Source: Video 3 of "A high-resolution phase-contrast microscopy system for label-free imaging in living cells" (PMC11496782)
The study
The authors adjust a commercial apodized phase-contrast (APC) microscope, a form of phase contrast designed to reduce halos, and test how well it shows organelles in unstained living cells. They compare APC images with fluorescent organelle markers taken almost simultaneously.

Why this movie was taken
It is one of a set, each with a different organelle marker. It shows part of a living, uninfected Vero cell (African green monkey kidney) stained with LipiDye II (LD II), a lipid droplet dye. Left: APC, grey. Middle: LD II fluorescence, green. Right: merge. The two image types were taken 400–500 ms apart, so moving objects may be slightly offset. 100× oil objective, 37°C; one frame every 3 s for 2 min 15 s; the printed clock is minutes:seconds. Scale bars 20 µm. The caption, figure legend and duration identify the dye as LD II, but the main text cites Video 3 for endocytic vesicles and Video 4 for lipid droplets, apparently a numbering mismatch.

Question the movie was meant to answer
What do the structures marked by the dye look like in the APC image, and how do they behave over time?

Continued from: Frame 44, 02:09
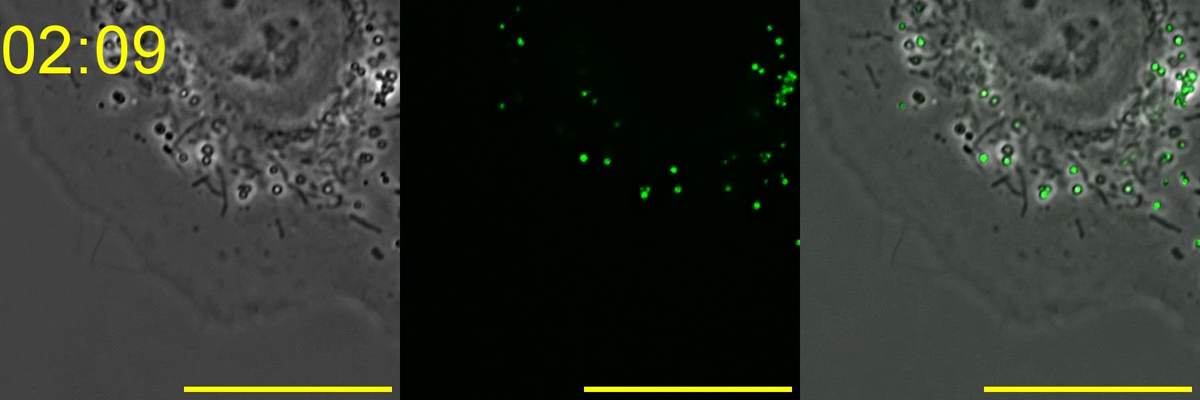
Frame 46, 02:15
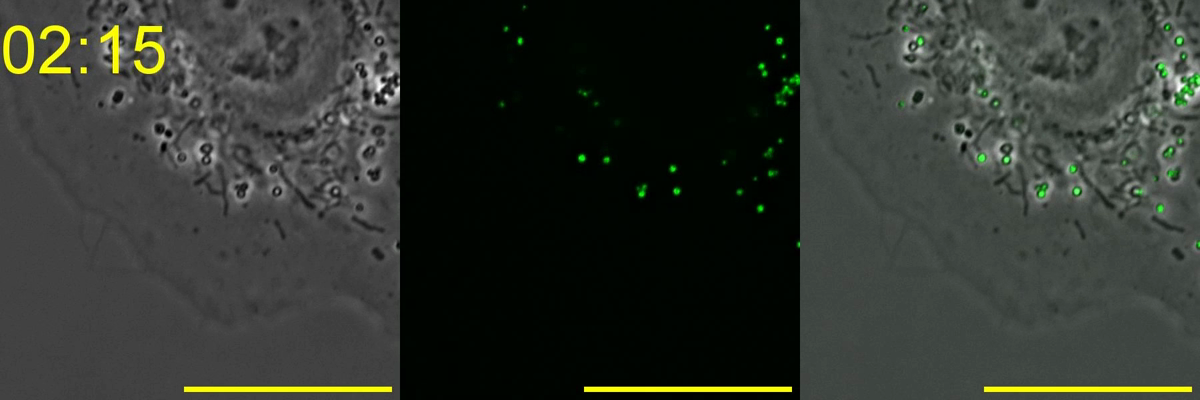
Lipid droplets remain mostly local to the end, with a few brief trips past unlabelled neighbours. At the outer end of the cytoplasm, an LD II-positive body moves about 1.5 µm nucleus-ward over 6 s and ends among dark bodies, consistent with dynein or a shared pull. The droplet that had travelled in from the margin, nearly still for about 30 s, restarts abruptly and shifts about 1 µm sideways in the last 3 s, partly undoing its inward journey; its LD II spot sits ahead of its APC body, as expected if it was still moving between exposures. A pause and reversal fit opposing motors on one cargo, but the record ends before the run does.

Beside the nucleus, the bright-centred ring turns into a dark dot by 132 s as LD II dims, supporting a focus change. A droplet can thus look like ring or dot, so the solid LD II-positive granule could be a slightly defocused droplet.

The extended mitochondria-like arm stays nearly straight. The large vesicle and its droplet remain paired, while the dark chain bends away from its former droplet partner, still without clear contact.

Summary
This Vero cell keeps its neutral lipid in small droplets among vesicles and mitochondria-like threads around the nucleus. Most LD II-positive droplets only jostle: those that could be followed throughout move a median of about 0.2 µm per 3 s, and only about 1% of steps exceed 1 µm. One droplet is different. It starts at the outer margin and works inward in bursts at 45–48, 60–66, 84–87 and 93–99 s, ending nearly 9 µm from its start before partly reversing at 132–135 s. Another, below the nucleus, runs outward at 54–57 s and back at 63–66 s. An unlabelled dark granule travels about 8 µm nucleus-ward at 12–36 s, and another goes about 4 µm into the lamella, fastest at 75–78 s. Speeds of 0.5–1 µm/s over 3 s, with stops and reversals, suggest microtubule motors, as shown for droplets in COS1 monkey kidney cells (PMC4976208), though neither motors nor tracks are visible here. Some organelle partners stay together, while a four-body cluster formed by 33 s opens by 81 s and later loses contact with its droplet. The threads buckle, straighten, cross and extend, most sharply at 120–123 s. Two droplets come into contact at 108 s, but the movie shows no clear droplet fusion, growth or consumption, as expected for so short a recording.

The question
The movie answers partly. Most LD II spots coincide with compact round bodies about 1 µm across or less, but in two forms: roughly 40% show a bright centre, dark rim and halo, and the rest are dark dots (00:00, 00:33, 02:15). Size probably explains part of this, since small droplets look like dots with a similar microscope (PMC12914761), and focus explains part, since one droplet changes from ring to dot between 129 and 132 s. Similar dark bodies and pale-centred rings lack clear LD II; in the study's LysoTracker movie, bodies labelled by LysoTracker are mostly dark without a bright centre, while many bright-centred rings are unlabelled. A bright centre therefore favours a droplet, but a dark dot alone does not identify one. Behaviour is visible but sampled every 3 s in one focal plane: mostly local jostling, occasional runs and changing contacts. Mechanism remains open. The dye match supports lipid droplets, not endocytic vesicles, as the marked structures.

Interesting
1. The travelling droplet follows, within about 0.3 µm, the line that an unlabelled dark granule took inward at 21–33 s, about a minute earlier. They may share a microtubule or bundle. Confident about the two paths, unsure of the track; label microtubules and lysosomes, image faster, and add nocodazole or inhibit dynein.

2. Droplet contacts differ in persistence. The large vesicle and its droplet turn together through 135 s, and the group below the nucleus also stays together, whereas the dark chain loses its droplet by 111 s. Two other droplets meet at 108 s and stay as one elongated LD II spot to the end, which suggests touching rather than fusion. The lasting pairs may be tethered. Moderate confidence; label late endosomes/lysosomes and mitochondria, then pull pairs apart with optical tweezers.

3. The longest mitochondria-like thread springs from an S-bend to almost straight at 21–33 s without visible breakage. It may be elastic and loaded by motors or cytoskeleton. Confident about the shape change, not the cause; image mitochondria and microtubules faster, with nocodazole or kinesin inhibition.

